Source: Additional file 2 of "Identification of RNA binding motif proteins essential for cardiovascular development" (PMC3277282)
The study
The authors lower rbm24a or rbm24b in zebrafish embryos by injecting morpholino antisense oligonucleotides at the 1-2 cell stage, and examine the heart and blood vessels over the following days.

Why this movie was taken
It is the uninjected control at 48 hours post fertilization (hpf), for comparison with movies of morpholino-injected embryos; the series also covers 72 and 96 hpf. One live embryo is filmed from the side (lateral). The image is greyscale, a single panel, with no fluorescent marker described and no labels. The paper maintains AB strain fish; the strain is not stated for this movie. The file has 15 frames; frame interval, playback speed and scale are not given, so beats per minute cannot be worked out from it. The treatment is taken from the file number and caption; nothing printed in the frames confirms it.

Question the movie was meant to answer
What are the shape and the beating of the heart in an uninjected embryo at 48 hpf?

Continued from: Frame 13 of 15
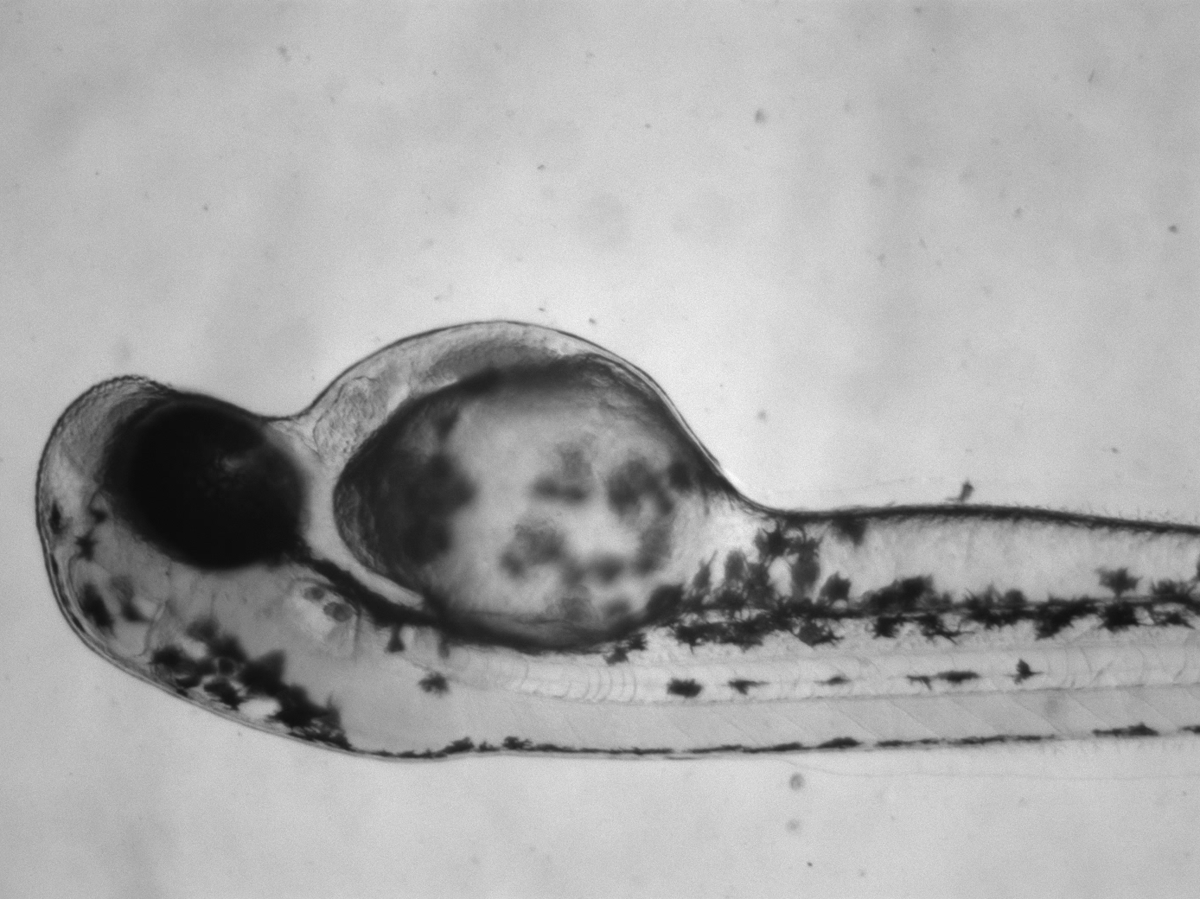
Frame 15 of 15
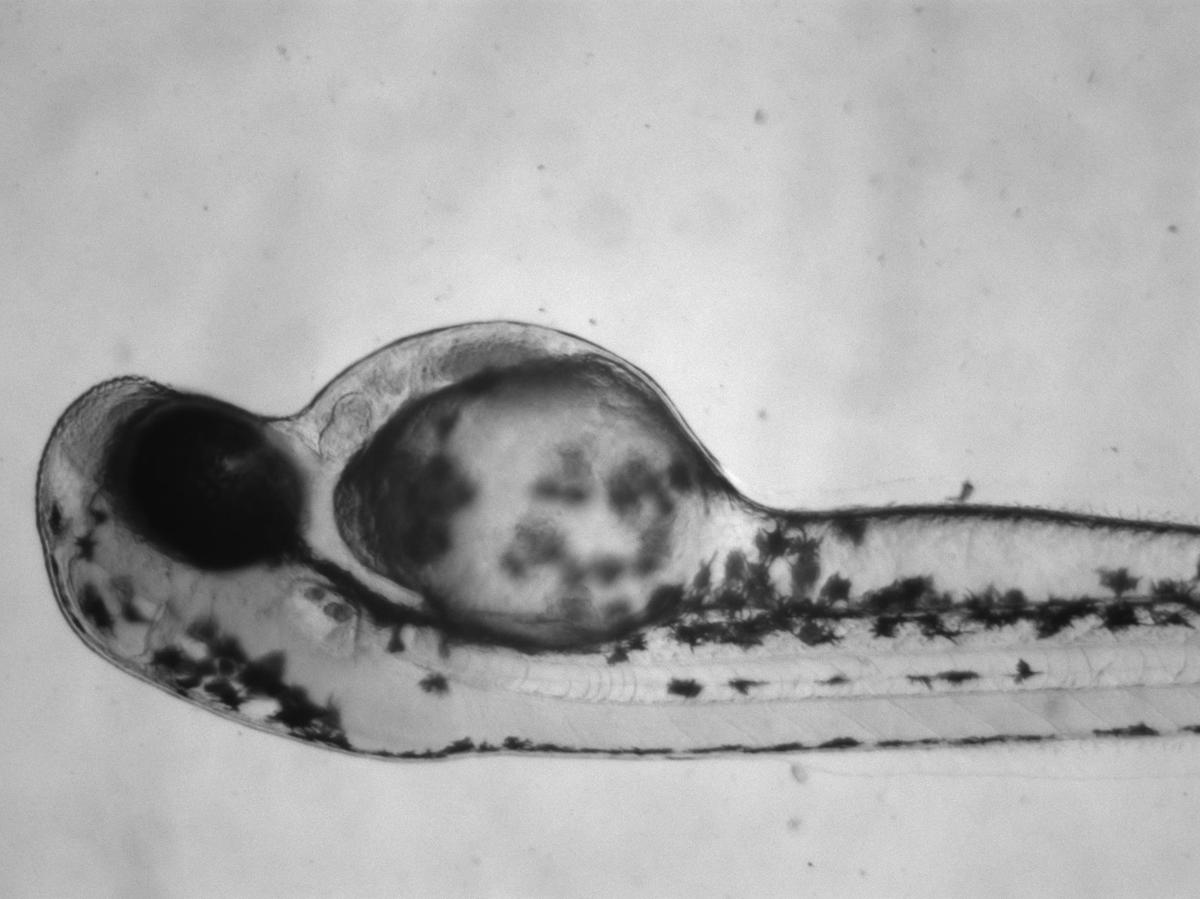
The ventricle contracts for a fourth time, and the movie ends with it still small. Its mottled, distended profile in frame 13 first tightens into a smooth oval, while the space behind it pales as if the atrium had emptied. It then shrinks to a compact form with a clear double contour, drawing away from the tissue behind the eye. This is probably calcium-driven shortening that thickens the myocardium around a narrowing lumen.

As it empties, grainy, streaked material reappears in the formerly pale space toward the yolk's blood pool. This fits blood refilling the atrium, perhaps helped by the pull of the shrinking ventricle, or partly backflow through the valveless canal; the alternation has now recurred with each sampled contraction.

The compact profiles of frames 4, 8 and 15, with one more probably missed just before frame 12, suggest a fairly regular beat of about three and a half frames, if no beats were skipped. For the control, the movie shows strong, repeated ventricular emptying and no obvious pericardial swelling. Atrial shape, the canal and the full looping remain unresolved, so chamber coordination is inferred.

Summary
The heart of this 48 hpf embryo pumps blood arriving over the yolk toward the head. In zebrafish, the beat starts at the inflow, crosses the atrium and then the ventricle [PMC3473062]; calcium enters the muscle cells and shortens their sarcomeres, and calcium removal lets the wall relax and refill. The movie shows only the mechanical result.

The chamber nearest the head, very probably the ventricle, is broad and grainy while filling (frames 2, 6 and 13) and fullest in frames 3 and 10, against the tissue behind the eye. Contraction turns it into a smoother oval (frames 7, 11 and 14), and it is most compact in frames 4, 8 and 15. Frames 1, 5, 9 and 12 show early refilling. Four contractions are sampled, the last still in progress at the end, and the peak of the third falls between frames.

Grainy material, probably blood entering the atrium, extends from the yolk toward the ventricle as the ventricle shrinks and lingers while it refills. The space turns pale only around the fullest stage and early contraction (frames 3, 7, 11 and 14), as if the atrium had just emptied. The eye and trunk stay still, so the heart itself moves.

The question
The movie answers partly. The beating is clear: the ventricle fills and empties repeatedly, with marked narrowing (fullest in frames 3 and 10; most compact in 4, 8 and 15), and returns to similar shapes each time. The frames fit one regular beat of about three and a half frames, but sparse sampling could hide beats, and no rate can be given.

The shape is only partly shown. The ventricle is a smooth, elongated to oval chamber between eye and yolk, in a pericardium without obvious swelling. The order in which the space behind it empties and fills fits an atrium beating before the ventricle. The atrial wall, atrioventricular canal and loop are not resolved from this side, so normal looping and chamber coordination are inferred. One embryo cannot show the range among controls.

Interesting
The ventricle shows a double contour when contracted (frames 4 and 15), but also at its fullest (frames 3 and 10), so the inner line is not simply a sign of contraction. It could be endocardium, separated from the outer surface by myocardium and perhaps remaining cardiac jelly. I am moderately confident it is a lumen edge, less so about the layers. Fast imaging of separate myocardial and endocardial reporters would test this.

Blood-like material fills the space behind the ventricle as the ventricle shrinks (frames 4, 8 and 15). Ventricular pull might assist venous return, atrial relaxation alone could explain it, and some may be backflow, because before valves form the flow in the canal reverses for part of each beat, including at 48 hpf [PMC2773122]. The timing recurs, but the cause is a guess. Fast tracking of labelled red cells through the canal would separate these.

The body wall over the heart dips inward slightly when the ventricle is full (frames 3, 6, 10 and 13) and springs back as it contracts, a movement far smaller than the ventricle's own. The two chambers together may hold least just after the atrium empties, or pericardial fluid may shift around the heart. My confidence is low, because one side view gives no volumes. Gated three-dimensional imaging of both chambers would measure the exchange.

